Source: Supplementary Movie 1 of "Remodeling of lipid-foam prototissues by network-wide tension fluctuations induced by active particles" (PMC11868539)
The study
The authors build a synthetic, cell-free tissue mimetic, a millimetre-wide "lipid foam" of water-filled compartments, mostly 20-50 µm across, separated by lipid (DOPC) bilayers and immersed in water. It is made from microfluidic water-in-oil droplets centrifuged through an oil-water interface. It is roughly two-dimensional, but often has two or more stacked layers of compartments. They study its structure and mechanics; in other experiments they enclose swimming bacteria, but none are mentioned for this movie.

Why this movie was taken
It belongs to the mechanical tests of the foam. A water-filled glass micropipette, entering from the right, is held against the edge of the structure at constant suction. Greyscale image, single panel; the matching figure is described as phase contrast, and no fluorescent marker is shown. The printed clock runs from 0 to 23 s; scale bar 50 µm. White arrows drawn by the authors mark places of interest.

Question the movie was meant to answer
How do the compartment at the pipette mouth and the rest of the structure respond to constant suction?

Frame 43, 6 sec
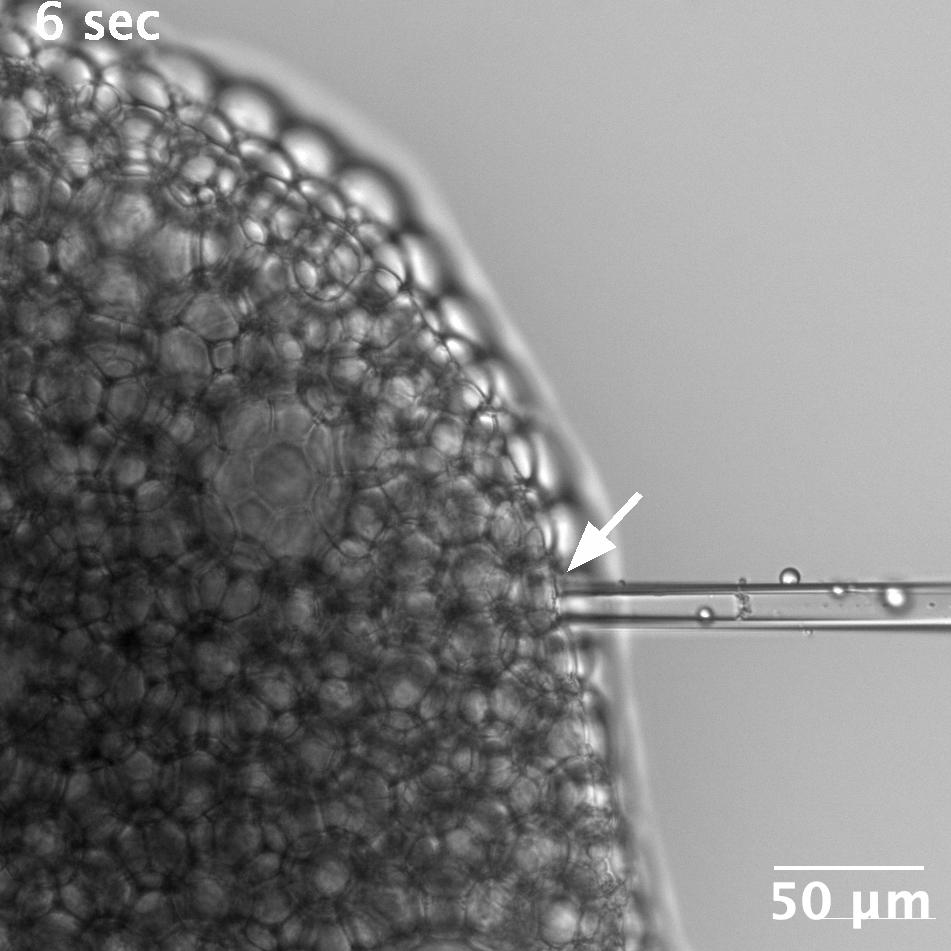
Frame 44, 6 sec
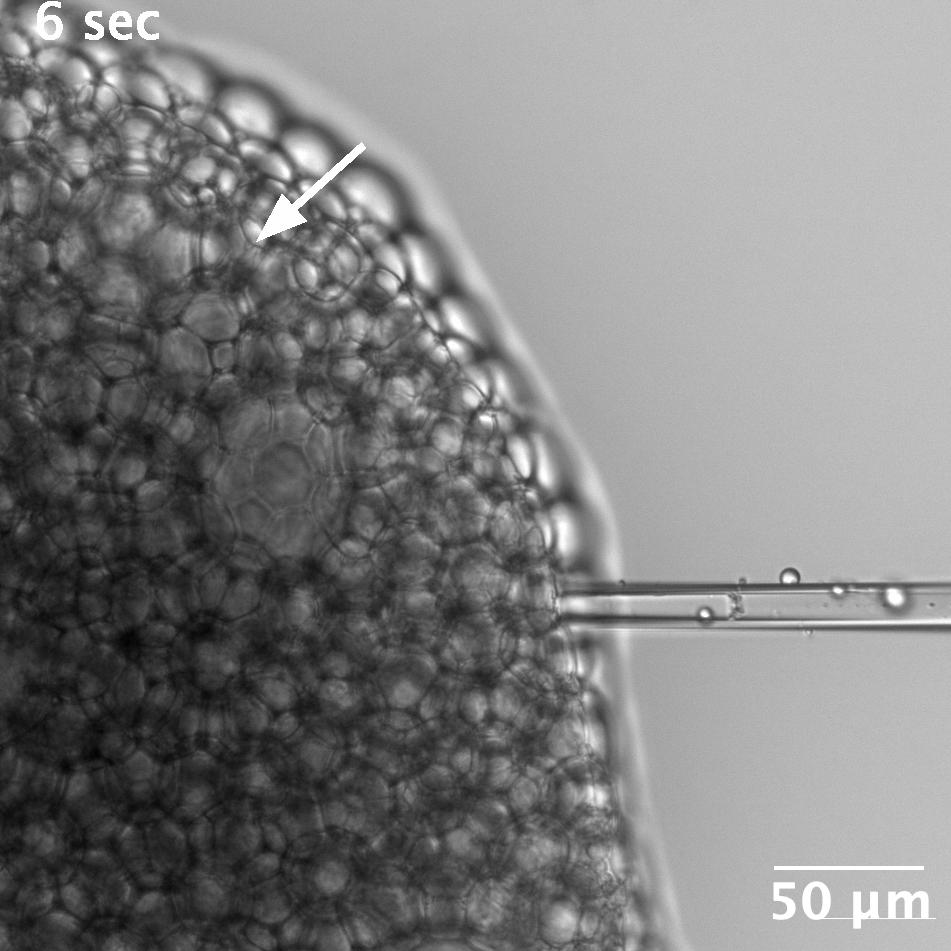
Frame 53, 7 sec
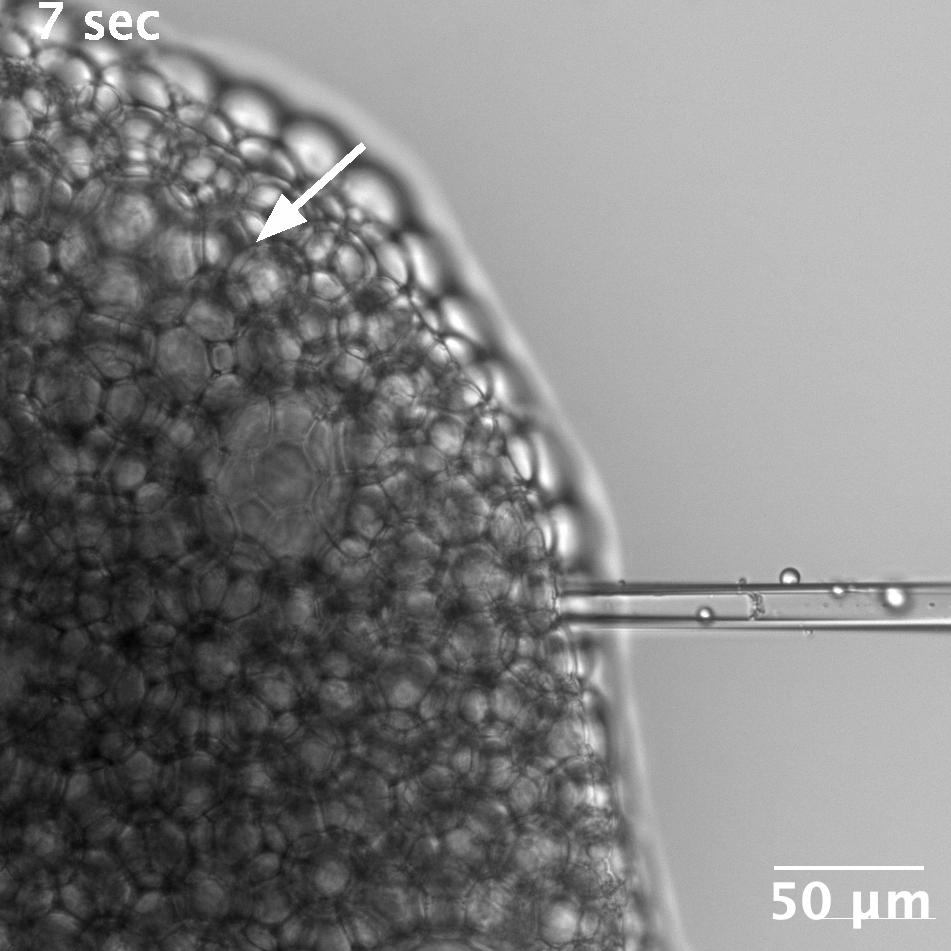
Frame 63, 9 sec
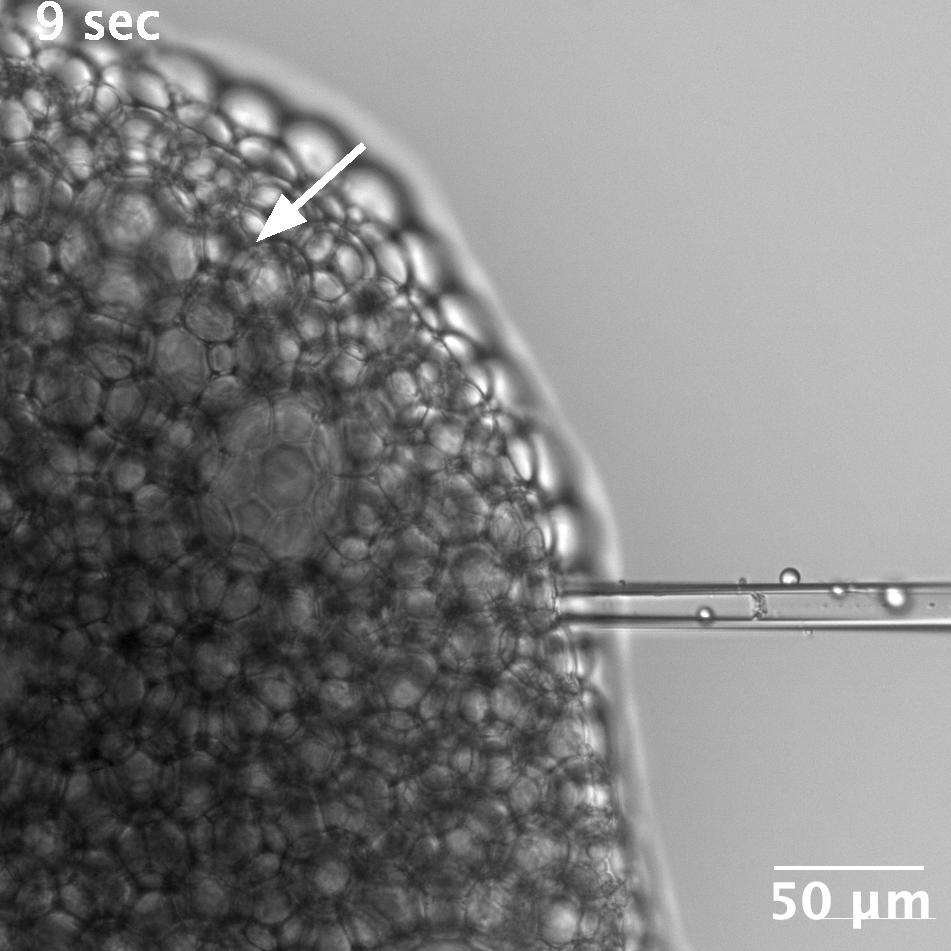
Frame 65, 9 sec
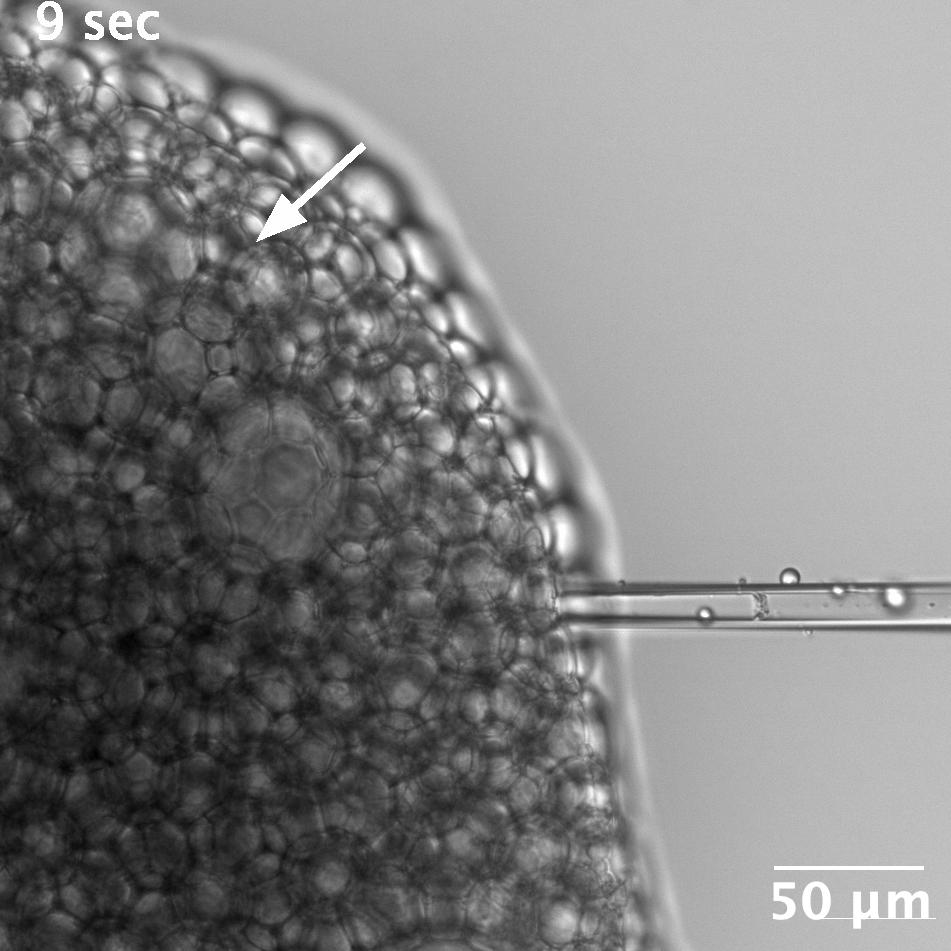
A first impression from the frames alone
Distant contacts fail in sudden, separated steps while the tongue in the pipette shows no matching jump. Seen: a rim contact changes near 7 s. The arrowed site reorganizes within about half a second, and around 9 s the band 80-125 µm from the mouth passes through successive wall patterns. The front in the pipette only slows or wavers near 65 µm, and neither far site returns to its old pattern. Known: swaps in dry two-dimensional foams can propagate between separated sites (PMC10042865). Inference: losing the mouth compartment may have loaded the foam, with stored stress then released as a short avalanche that skips intact packing. This would be non-local plasticity in a bilayer-bonded material, where film adhesion and stacking could alter how stress is passed on. The far site had already begun to change near 6 s, so the causal link is open.

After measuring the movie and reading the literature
Suction sets off stepwise rearrangements across lipid foam
In one suction test on an artificial lipid-foam tissue, three separate patches about 90-155 µm from the pipette rearranged one after another once the compartment at the mouth was lost, and the material inside the pipette shifted during the first two of these three events.

What could not be tested comes first: this is one pull, with no recorded pressure, no unloaded foam filmed equally long and no second suction movie. Cause is therefore inferred.

The finding says that contacts far from a suction pipette fail in separate steps while the material in the pipette shows no matching jump. The first part holds. For 32 frames only the pipette and mouth change. At frames 33-35 the first tongue is lost and the rim shifts. Three of three distant events come afterwards: the arrowed region, about 148 µm away (frames 49-52); the band, 92-101 µm away (59-66); and a set the first reader missed, in the left and lower-left foam, 133-155 µm away (97-121). The first two leave lasting changes. The rim about 70 µm away changes mainly at frames 33-43, earlier than reported.

The second part is wrong for two of three. The tongue advances 2.7 µm during the arrowed event and 1.5 µm during the band event, retracting partly after each, while the wall is steady to 0.04 µm. It gives no distinct signal for the late set, and moves 0.55 µm while the foam is quiet. Without the two early events, tongue and foam are not correlated above chance (21 of 78 shifts). It is not a general gauge.

One artefact matters: frames 44-46 copy 41-43, and 32 copies 31. The tongue's backward step there is a rewind. The events lie on unique frames.

The best account is ordinary foam plasticity. Just after the mouth compartment is lost, both sites that yield next move towards the mouth, by 0.15 and 0.55 µm, against jitter of 0.002 µm or less; the lower controls and the left patches move 0.04 µm or less. This supports loading of the first two sites. It speaks against direct loading of the late ones, which first shift, slightly and away from the mouth, during the band event. The band also moved back before it yielded, so a simple chain is not shown. Ageing and pressure changes remain possible.

In Movie 2, under a different load, three local bursts follow loading and die away.

The source paper already states that aspiration triggers "a series of remodeling events", and the authors liken Movie 1 to larger-scale events in their review reply. Its Fig. 1f-g shows only the mouth. Separated, propagating swaps are known in dry foams, where discrete collective events show little correlation. What remains is timing, the late set and two tongue shifts, worth repeating with recorded pressure.

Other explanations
1. Spontaneous ageing (about 10%; higher for the late set). For: no unloaded control; 3 events only. Against: 32 quiet frames before E1 (about 5 s, short); quiet after about frame 123; E2/E3 sites were displaced at E1.
2. Uncontrolled pressure change or pipette motion moving tongue and foam together (about 10%). For: pressure is not recorded; the tongue moves in the same frames as E2 and E3. Against: the wall is still (0.04 µm) and activity is centred 90-150 µm away.
3. Focus or layer shift (about 3% for E2/E3). For: stacked layers. Against: changes are local and last to the end; most controls are stable.
4. Editing artefact (about 2%). Real for frames 32 and 44-46, but E1-E3 and the late set lie on unique frames.

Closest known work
Nearest: PMC11868539 (source, opened): same movie, same claim of a triggered series. Left as new: only timing, distances, the late set and the tongue shifts, each from one pull.
PMC10042865 (opened, passages): separated T1 events propagate in dry 2D foams. Same: stepwise separated rearrangement. Differs: surfactant foam, no suction. It reports that discrete collective events follow a Poisson distribution with little correlation, which counts against assuming a chain.
PMC11398538 (opened, passages; modelling preprint): avalanches by stress redistribution between soft spots in sheared model tissue. Same mechanism proposed; different system.
PMC13351756 (opened, passages): T1 plasticity in adhesive biomimetic emulsions under cyclic shear; no distant sequence after aspiration in what was read.
PMC8932575 (abstract opening only): avalanches in simulated growing epithelium.
Ref. 18 and 10.1039/D1SM00097G were not found in PubMed Central searches and not read.

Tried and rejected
Tongue as a general gauge of foam activity: from frame 57 on, signed speed r = 0.41 (0 of 93 shifts as high), absolute speed r = 0.44 (5 of 93); without E2 and E3, r = 0.27 (21 of 78) and 0.24 (23 of 78): rejected as a general rule. E1 directly loading the late left-side sites: rejected (0.01 µm). First pipette kymographs used the wrong height; mouth corrected to (559, 607) and distances recomputed (16 -> 21). Tongue template at frames 35-39 is unreliable (it matched near a fixed feature) and not used. Optical flow is noisy; its 0.8 and 0.3 µm estimates for band and arrowed site are larger than patch registration (0.55 and 0.15 µm), so the latter are used. Copied frames 44-46 excluded. Movie 2 early activity lies mainly at the approaching capillary.

